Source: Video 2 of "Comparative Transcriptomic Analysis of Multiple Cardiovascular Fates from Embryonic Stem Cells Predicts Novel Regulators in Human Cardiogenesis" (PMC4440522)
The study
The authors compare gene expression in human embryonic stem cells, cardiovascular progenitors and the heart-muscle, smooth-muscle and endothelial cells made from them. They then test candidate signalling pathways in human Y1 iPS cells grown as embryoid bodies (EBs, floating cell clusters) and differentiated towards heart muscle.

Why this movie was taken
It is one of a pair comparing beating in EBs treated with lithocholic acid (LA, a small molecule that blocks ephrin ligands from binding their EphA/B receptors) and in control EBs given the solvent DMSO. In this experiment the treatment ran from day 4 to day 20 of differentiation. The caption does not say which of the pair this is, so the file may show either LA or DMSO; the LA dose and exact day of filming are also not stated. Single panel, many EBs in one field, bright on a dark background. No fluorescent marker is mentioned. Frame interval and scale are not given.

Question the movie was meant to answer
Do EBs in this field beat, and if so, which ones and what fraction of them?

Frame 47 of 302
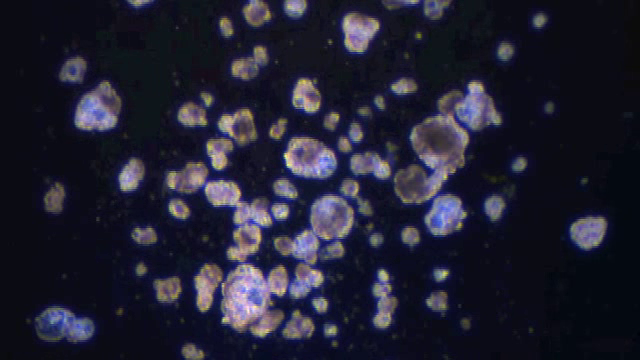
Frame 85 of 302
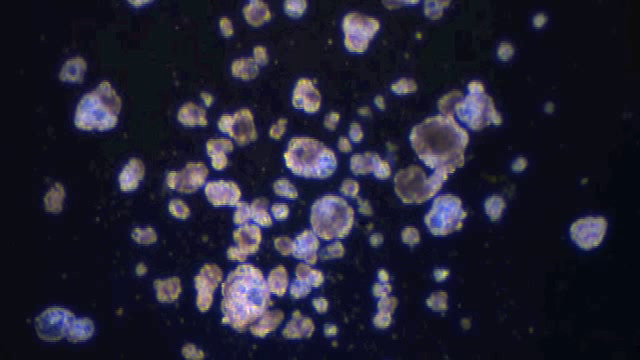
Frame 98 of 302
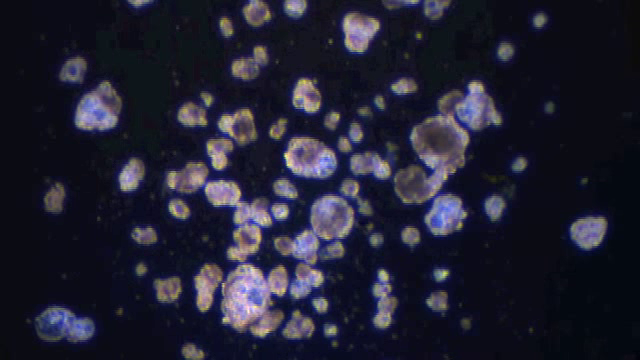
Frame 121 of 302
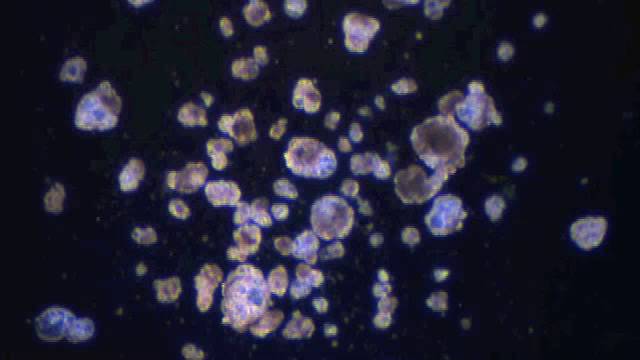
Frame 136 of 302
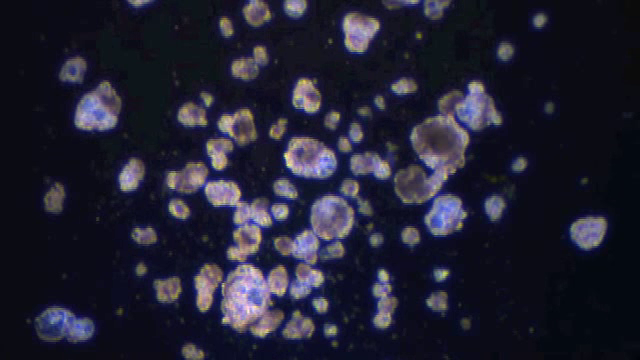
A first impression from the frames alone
The bridge swings past rest in the opposite direction after each tug, which passive recoil does not easily explain. The notes record a fast tug toward the smaller body (about frames 44, 106, 169, 231, 292), recovery within about 5 frames, then a slower swing the other way in every cycle (held at about 54-58, extreme near 117-121, about 180-183, around 241-247, still going at 299-302). Established physics: sub-millimetre tissue moving slowly in medium is dominated by viscosity, so simple elastic recoil should creep back to rest without overshooting. Inference: the reverse swing may be a second contraction, for example muscle on the far side of the cyst wall activated about 10-14 frames later. That would mean a slow wave running round the smaller body, or a third patch. Displaced cyst fluid or release of the pull on the larger body are passive alternatives. The wording 'elastic recoil' in the notes is therefore probably the weaker reading.

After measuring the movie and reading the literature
A beating cell cluster swings both ways
In one fused cluster of lab-grown human heart tissue, every beat pulls a tissue bridge one way and then, about a dozen frames later, past its resting place the other way, while the far wall of the attached hollow-looking ball appears to shorten late; whether that late shortening is a second muscle contraction has not been tested.

No calcium, voltage or myosin-block test exists for this movie, so the cause of the reverse swing is inferred. The movement itself is real, in one body only.

The smaller, hollow-looking body of a fused chain and the bridge joining it to a larger body make a two-way movement. The bridge is tugged toward the smaller body at frames 44, 107, 169, 232 and 292. Ten to twelve frames after the tug it lies 0.5 px beyond its pre-beat position the other way (0.3 px in the last beat, cut off by the file end), in 5 of 5 beats. Non-beating neighbours show at most 0.11 px in the same windows. Some of this is slow creep: the bridge is still 0.1-0.2 px displaced thirty frames later, and the reverse swing can be smaller or larger than the tug depending on baseline.

Simple recoil fits poorly. The larger body, in the same medium, hardly passes rest, and only 1 of 371 rhythmic tiles in Video 1 met the same test. The larger body's release is not the cause: the two bodies drift in phase, and the swing keeps step with the tug (SD 0.6 against 3.1 frames).

Rim tracking shows local deformation. In 4 of 4 complete beats the bridge-side wall shortens first (peak +1 to +3) and the far wall 10-14 frames later. The timing holds for three tracking windows; the amplitude does not (far wall 2-7%). Rigid movement does not reproduce it and a planted far-wall compression was detected. This favours a second, delayed contracting region over rigid rocking, but not a wave running round the wall, since sectors between stretch.

Three results count against a confident claim. The top bulge begins before the swing. Far-wall shortening reaches half-height no earlier than the swing. And 2 of 7 usable bodies in Video 1 have similarly spread wall sectors without such a swing. Fluid displacement and unequal passive relaxation therefore remain serious: I give delayed contraction about 50% and passive shape change about 40%.

The paper says only that fewer treated bodies beat; neither the text searched nor Figure 6 reports regional timing. The kind of behaviour is known: hearts with delayed activation show early shortening then rebound stretch (PMC10716988), and staggered contraction is described in stem-cell heart sheets and fused chick fragments. What remains is a measured single example. Two calcium transients per beat, one on each wall, would support delayed contraction; one shared transient ending before the swing would refute it.

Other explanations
1. Passive shape change (about 40%): near-wall contraction displaces cyst fluid or the indented top, and unequal relaxation carries the bridge past rest. For: the top bulge starts before the swing; large motion at the interior fold; far-wall half-height is not earlier than the swing. Against: raised internal pressure should stretch the far wall, which instead shortens in 4/4 beats.
2. Out-of-plane tilt or rocking (about 5%): in-plane rigid motion is excluded by; tilt cannot be excluded from one view.
3. Simple elastic recoil of one element (<3%): overdamped recoil should not pass rest (established physics, applied by inference); the larger body hardly does so. Slow creep between beats accounts for part of the excursion, not all.
4. Release of the larger body's pull (<3%): lag drifts by 8 frames relative to that body, but stays with the tug.
5. Compression or shake artefact (<2%): non-beating EBs show at most 0.11 px; the beat period does not match the keyframe spacing.

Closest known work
Nearest: PMC10716988 (opened): patients with electrical delay and a two-compartment ventricle model show early shortening followed by rebound stretch of the early-activated wall. Same: sequence and mechanical logic. Differs: human ventricle with measured QRS delay; here no electrical data.
PMC7511828 (opened): in hiPSC-CM sheets contraction starts at several sites, out of electrical order. Same: regionally staggered contraction by motion vectors. Differs: flat sheet; no swing past rest in the passages read.
PMC7552607 (opened): paired chick heart fragments beat with delay, 1:n synchrony or reentrant-like sequences. Differs: primary tissue, delay between fragments.
PMC11035500 (opened): highlight of multi-chamber cardioids with calcium propagation between chambers. Differs: designed chambers.
PMC9054831 and PMC9773542 (opened by keyword): no relevant passage.
Ten-search limit nearly used. What is left as new is only the example: a two-way swing within one fused cyst of an iPS-derived embryoid body.

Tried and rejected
- Smooth wave round the rim: unsupported; intermediate sectors stretch.
- Larger-body release: rejected by phase drift.
- Compression and shake: rejected.
- Mean rim strain +1.2% as cyst inflation: not trusted; the top bulge dominates.
- Absolute strain values: not trusted, as they change with window.
- Late sector shortening as a unique signature of this body: rejected, 2 of 7 usable EBs in Video 1 show a similar spread; two more had unreliable beat periods (130-131 frames) and were left out, and neighbours touch many of these EBs.
- Edge trace at 210 degrees failed and at 150 degrees jumped; not used.
- Interior area-strain spots were not read as contraction.
- Seconds and micrometres: frame rate and scale unknown.

